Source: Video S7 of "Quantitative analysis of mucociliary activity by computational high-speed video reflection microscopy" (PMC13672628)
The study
The authors grow human nasal epithelial cells at the air-liquid interface until they make mucus and beating cilia, then film the air-exposed surface from above with a high-speed camera in reflected light, to measure mucociliary activity in cultures from healthy volunteers and people with primary ciliary dyskinesia.

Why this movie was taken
It is an example for the visual description of how mucus is distributed on cultures. There is no fluorescent marker. Grey level reports the local slope of the reflecting surface: flat spots look bright, inclined spots dark. Single panel. Labels mark a rather thick mucus layer (top, blue tint added by the authors), the edge of a mucus droplet (arrow) and a mucus-free area (bottom). Scale bar 100 µm. Frame rate, playback speed and any filtering are not stated for this movie; no clock is printed. The donor is not stated; the accompanying text describes healthy cultures.

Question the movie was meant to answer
What motion, if any, can be seen in the thick mucus and in the neighbouring mucus-free area, and how do the two areas compare?

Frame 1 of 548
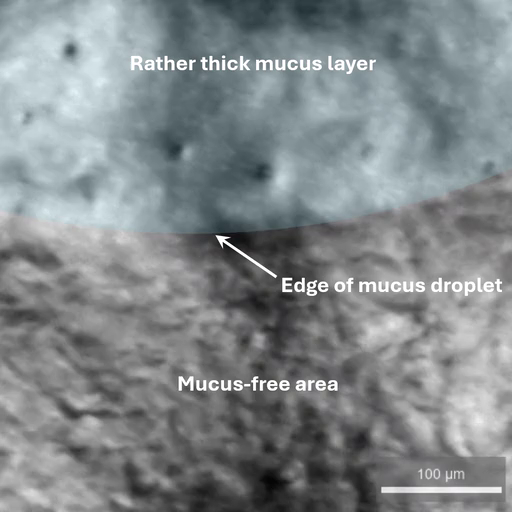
This is a human nasal epithelium grown at the air-liquid interface, viewed from the air side. In such cultures, goblet cells secrete gel-forming mucins, while multiciliated cells, each with many dynein-driven cilia several micrometres long, beat in a thin periciliary liquid, typically several to over ten times a second. In the airway, ciliary tips push the overlying mucus and clear trapped particles. Light reflects here mainly from the air-facing liquid surface, so the cilia are probably seen only through the slopes they impose on it. The movie asks how much of their beating reaches that surface through thick mucus compared with a neighbouring area without it.

At this moment the epithelium carries a mucus droplet whose surface is smooth, with broad, gentle undulations tens of micrometres across and a few isolated pits or bumps roughly 10–15 µm wide, possibly trapped cells or debris. Beyond the droplet's edge, the mucus-free surface is crowded with short, irregular slopes, mostly about 10–30 µm long. This fits a thin liquid film shaped closely by cilia and cell tops, whereas thick mucus probably smooths such fine relief. Static cell relief could look similar, so one frame cannot establish beating, its coordination or mucus transport.

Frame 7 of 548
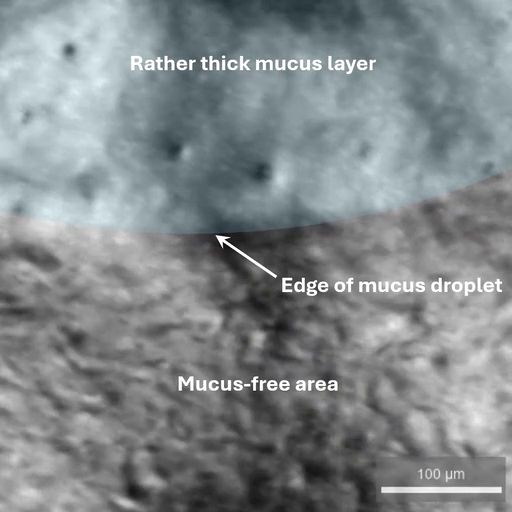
The liquid surface over the mucus-free epithelium is being actively reshaped, most likely by cilia beating just beneath it. By frame 7 many slopes 10–30 µm across are replaced: a rounded smooth patch vanishes, a new compact dip or bump appears to its right, and creases farther left weaken. Static cell relief cannot by itself explain this, although some larger features persist. Whole-culture shaking is unlikely, because the pits in the neighbouring mucus hold position to within roughly 1–2 µm.

The mucus is not motionless: its broad, shallow undulations change slightly around those pits. Ciliary force probably reaches its surface in smoothed form, spread by the viscoelastic mucin gel, though cilia there could also be less active. The stationary pits give no sign of net transport yet. Frames 1 to 4 are one held image, so the stillness before the change is not a pause in beating, and all of the change falls in the last three frames. That is too short to read a beat frequency or a wave direction.

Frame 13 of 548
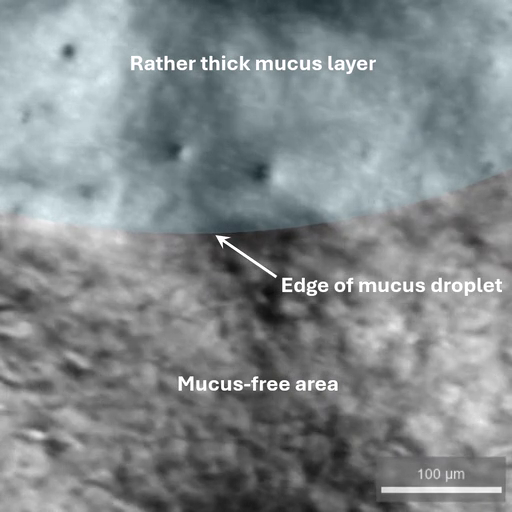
The cilia-driven film over the mucus-free epithelium keeps changing shape. The compact dip or bump that appeared by frame 7 fades in place and is gone by about frame 11, so it was probably a brief deformation of the liquid, not a cell or lodged debris. The creases beside it flatten over the same few frames, while new short slopes sharpen farther left. A bright patch nearby persists, perhaps because the cell layer sets a slower tilt beneath the rapid relief. Most single slopes fade and form without clearly travelling, but taken together the relief shifts about 2 µm in three frames, nearly parallel to the droplet edge, a first hint of a travelling ciliary wave. About one new image is recorded every three frames and the rest are blends, so finer timing is not available.

The mucus again deforms more broadly: a light-dark slope boundary sharpens and a faint small pit weakens, while the main pits stay put. Its relief shifts the same way by about 3–4 µm in three frames. This supports the gel smoothing and passing on a moving ciliary drive, still without visible transport.

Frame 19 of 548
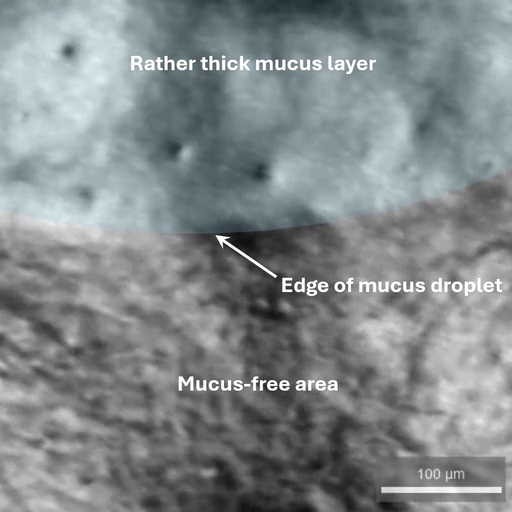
The beating cilia probably coordinate over more than single cells here. As the mucus-free film is remodelled, a paired light-dark slope fades within about two frames, and by frame 17 a narrow oblique crease about 50–60 µm long forms nearby, among others running roughly parallel. Airway epithelial cells are typically about 10 µm wide, so such a crease would span several neighbours. Metachronal coordination could produce it, but so could surface tension linking independent beats. No single crease is clearly followed, yet the film's relief on average moves 2–3 µm in three frames, again nearly parallel to the droplet edge, which favours a wave.

The mucus deforms over larger distances: a rounded slope boundary, roughly 100 µm across, emerges between frames 15 and 19, while the boundary that sharpened earlier softens again and a small pit near the droplet edge becomes clearer. By frames 16–19 the changing slopes in both areas are largely the reverse of those in frame 1, as expected near half of an oscillation. With the main pits fixed, the gel is flexed back and forth faster than anything carries it along. A full period has not yet been completed.

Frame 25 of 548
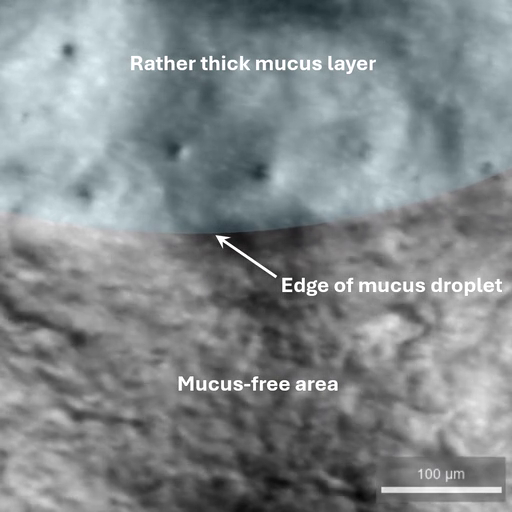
The cilia bring the surface part of the way back to its starting shape, so the reshaping is probably cyclic. By frame 25 the slopes in both areas again partly match those of frame 1, after having been nearly reversed. In the mucus-free film, a compact crease a short distance from the droplet edge breaks up and largely disappears by frame 23. Beside the persistent bright patch, a winding slope many tens of micrometres long sharpens by frame 21, holds for about two frames, then weakens in its lower part while its upper part stays. Long oblique creases on the opposite side also remain, so the film does not move as one simple wave, although its relief still shifts on average in the direction seen before.

The mucus changes slope while its main pits remain fixed. Toward the droplet's right flank, a darker slope fades as elongated slopes strengthen about 20 µm away, and the dark zone between the central pits broadens. A wave passing through the gel is the likelier reading, because the mucus relief as a whole shifts 3–4 µm in three frames along the edge, but local flexing may contribute. Its pace is comparable to that of the film, while its relief is broader.

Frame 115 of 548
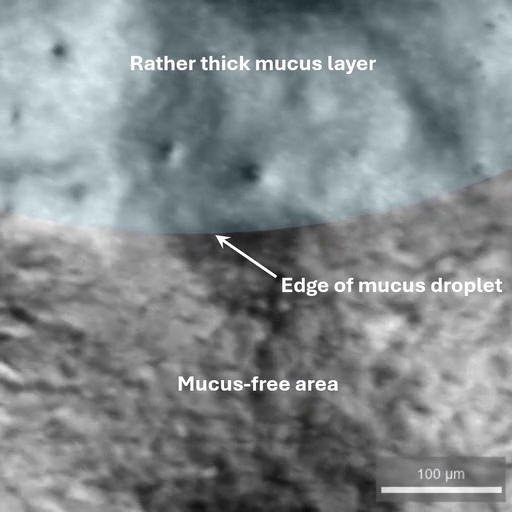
The mucus is being carried slowly sideways while its surface flexes. Since frame 25 the recognisable pits have shifted together by about 7 µm, nearly parallel to the droplet's edge. At about 0.08 µm per frame, this was too slow to detect over six frames. The persistent bright patch in the mucus-free area has not shifted with them, which argues against stage drift. Net ciliary pushing probably drives the gel, though a liquid current or relaxation of the droplet could also move it. The shared shift suggests that the mucins hold it together as one coherent sheet.

The faster flexing is a travelling wave. Over this interval, the mucus slopes move on average about 8–10 µm in five frames in the direction in which the gel is carried, roughly twenty times faster than the gel itself. They recur about every 23–24 frames: the dark band on the droplet's right flank changes shape and by frame 115 again resembles frame 91. The mucus-free film near the droplet recurs similarly, and its slopes shift the same way, by 7–8 µm in five frames but less consistently. A metachronal wave of beating cilia under both areas would explain this.

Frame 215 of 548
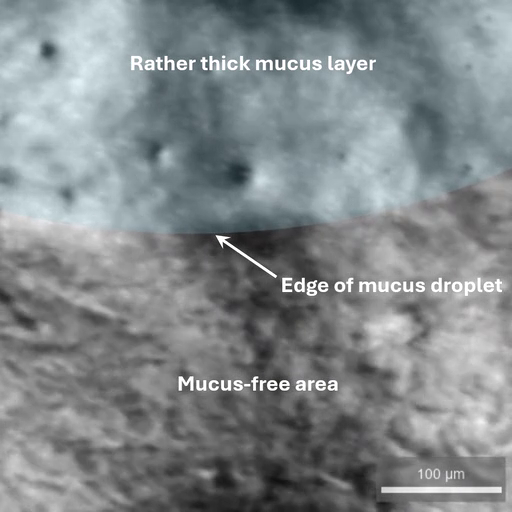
The mucus is still being transported as one coherent sheet, at the pace seen before. Since frame 115, pits from one flank of the droplet to the other have moved about 7–9 µm in the same direction, roughly 0.08 µm per frame. Their spacing has stayed the same to within 1–2 µm, so the gel is neither stretching nor relaxing measurably. This weakens droplet relaxation as the driver and favours sustained ciliary pushing, though a steady liquid current could also carry it.

The mucus-free film still deforms about a fixed position and shows no comparable drift, though its liquid could flow unseen without tracers. The rhythm of about 24 frames gains support: a branched crease beside the bright patch fades by frame 203 and returns by 212–215, close to its frame 191 form. The bright patch also dims around frames 200–203 before recovering, so cilia probably modulate that slope too. The mucus flank band broadens and narrows over a similar span, and mucus slopes keep running with the transport. In the film near the droplet the slopes share that heading, whereas farther away they show almost none, so ciliary coordination probably varies from patch to patch.

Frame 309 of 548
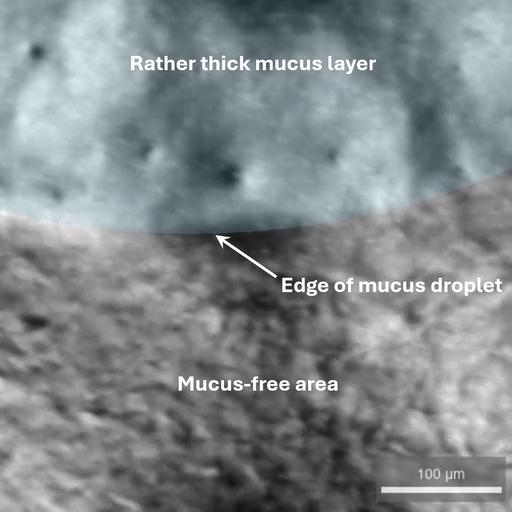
The cilia are still transporting the mucus sheet and flexing it. Since frame 215 the pits have moved roughly 6–8 µm further in the same direction, about 0.08 µm per frame. Their spacing changes by a few micrometres at most, within the uncertainty added by the flexing, so the gel remains coherent.

The mucus-free film shows a single travelling wave by eye. A dark dip on the side downstream of the drift slides about 20 µm between frames 285 and 291, then reappears near its starting place by 306 and repeats the path. A drifting particle would not return like this, so it is probably a deformation passed between neighbouring ciliated cells in metachronal sequence. It runs roughly the same way as the mucus, but some 40 times faster. Its recurrence is nearer 21 frames than 24, so the local rhythm probably varies somewhat. Most film close to the droplet shares this heading on average, but the film farthest from it has none. Mucus slopes move the same way too, about 10 µm in five frames. If the gel's motion marks the effective stroke, waves and stroke point the same way. In mammalian tracheas imaged by the same method, waves also run almost along the transport direction (PMC8827335).

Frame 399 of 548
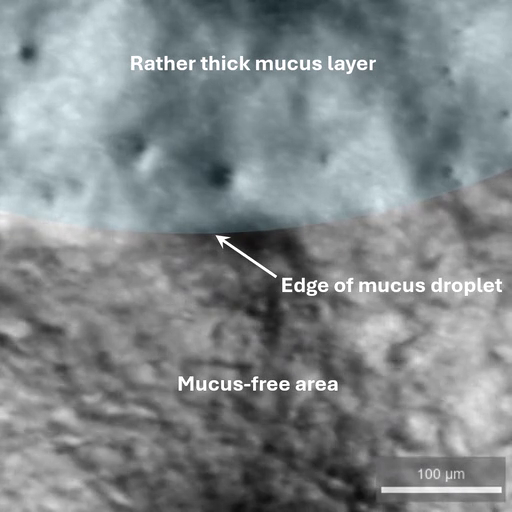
The mucus is still being transported as a coherent sheet, and neither its speed nor its shape has changed measurably. Since frame 309 the main pits have moved about 7 µm in the same direction, again near 0.08 µm per frame, and their spacing along the flow is kept to within about 1 µm. Another small pit has come into view on the upstream flank. Such steady motion fits continued ciliary pushing, but a liquid current remains possible.

The rhythm also holds. In the mucus, a faint slope between the central and right pits is clear around frames 375–381, nearly gone by 390–393 and back by 399. On the droplet's right flank, a dark slope moves about 14 µm with the transport between frames 379 and 393, so the repeating change there is a wave passing through the gel. Over the mucus-free cells, the dark streak near the droplet edge and the curved slope beside the bright patch also look much as they did 24 frames earlier. Between these states, a crescent-shaped crease about 45 µm long forms by 390 and breaks up by 399 without travelling, so not all film deformation is a running wave. The bright patch stays in place, so the mucus-free relief remains anchored to the epithelium.

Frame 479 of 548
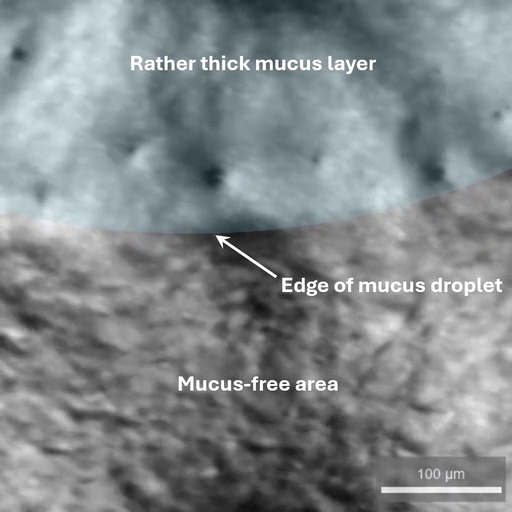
The cilia keep transporting the mucus sheet with no clear change in speed or coherence. Since frame 399 the pits, on both flanks and in the centre, have moved about 6–7 µm further in the same direction, roughly 0.08 µm per frame, with no pit clearly outrunning the others.

A wave again crosses the mucus flank. The dark slope there fades by about frame 464, reforms farther upstream by 467, and then runs about 20 µm with the transport to regain much of its frame 455 form by 479. At nearly 2 µm per frame, it moves more than twenty times faster than the gel that carries it. Over the mucus-free cells, the short crease below the bright patch and a longer one farther away recur likewise. If each cycle is one beat, the gel advances only about 2 µm per beat, less than the several micrometres a ciliary tip typically sweeps, suggesting slip or partial recoil.

Beside the bright patch, a dip shifts about 15 µm in the same direction between frames 467 and 473, then fades by 479, so a similar wave probably runs through the film, though less regularly.

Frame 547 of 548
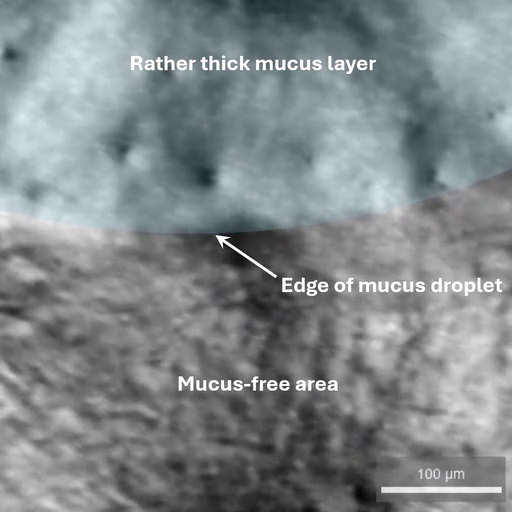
The cilia carry the mucus sheet on to the end without visibly slowing. Since frame 479 the pits have moved a further 5–6 µm in the same direction, again about 0.07–0.09 µm per frame, with no consistent difference between left and right. Summed over the movie, the sheet advances roughly 43–46 µm. The isolated pit lying deepest in the droplet has gone about 3 µm farther than the rest, so any internal stretching or shear of the gel is slight.

The wave in the gel continues: the dark slope on the droplet's flank fades around frames 529–532, reappears upstream by 533 and runs about 25 µm with the transport by 547, close to its frame 523 form. Recurrence over the mucus-free cells is only partial. There, a dip gathers from a crease by frame 538, splits into two by 541 and fades by 547 almost in place, so single features can still stay put even where the relief as a whole shifts with the wave.

Both areas therefore move: the mucus carries a broad wave and is itself transported, probably by ciliary pushing, while the thin film is reshaped finely around fixed sites, with weaker and patchier waves. Liquid flow there remains invisible without tracers.

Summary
In cultured nasal epithelium, ciliary beating deforms the air-facing surface above it, and mucus changes how that force appears. Over the mucus-free cells, the thin film is remodelled as soon as the movie runs (its first four frames are one held image): slopes 10–30 µm across form and fade within a few frames (frames 5–25) around relief that stays anchored to the epithelium.

The mucus flexes more broadly, probably because the mucin gel spreads and smooths local forcing. It is also transported. From frame 5 to 547 its pits advance about 43–46 µm, nearly parallel to the droplet edge, at a steady 0.08 µm per frame. Their spacing is nearly kept, so the gel moves as one sheet. Sustained ciliary pushing is the likeliest driver, though a liquid current remains possible.

The flexing is rhythmic: slopes recur every 22–24 frames in the mucus, about 24 in the film near it and 26–30 farther away, perhaps one beat cycle. It is also a travelling wave. In the mucus, slopes run with the transport at about 2 µm per frame (frames 379–393, 467–479, 533–547). Film near the droplet mostly shares this heading, as in a dip that twice slid about 20 µm (frames 285–313); far film shows almost no heading.

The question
Both areas move, but differently. The thick mucus combines a broad travelling wave with slow, coherent transport, clearest in the pits at frames 1, 115, 399 and 547. The mucus-free film shows finer changes at a similar or slightly slower rhythm, without net drift of its relief, and patchier waves (285–313). The stationary bright patch there argues that mucus drift is not stage drift.

The movie answers the visual comparison clearly but the mechanism only partly. Cilia are not resolved, no frame rate gives speed or beat frequency, and liquid flow in the mucus-free area would be invisible without tracers. The added tint lowers mucus contrast by roughly a quarter to a third, so its weaker relief is partly graphic and need not mean weaker beating.

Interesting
1. Waves and transport point the same way, with waves more than twenty times faster than the gel. In mammalian tracheas imaged by this method waves also run along the transport, but only about 4–8 times faster (PMC8827335), so this droplet may be carried inefficiently. Fairly sure of direction, provided the recording does not undersample the beat. Test: film faster and track beads with the wave.

2. The gel seems to move through a nearly standing average shape. The left border of the central dark zone shifts about 5 µm and the flank band about 10–15 µm, while pits pass by some 40 µm. Underlying cell relief could hold this shape, but uneven illumination could mimic it. Moderately sure. Test: profile surface height, then rotate the culture under the light.

3. The marked edge is not a sharp boundary for motion. A pit within about 15 µm of it travels about as far as most others, and the film's flickering is weak just outside and nearly doubles over some 60 µm. Mucus may thin out gradually past the drawn line, or the beating may differ. Moderately sure. Test: measure mucus thickness across the edge with beads at several depths.

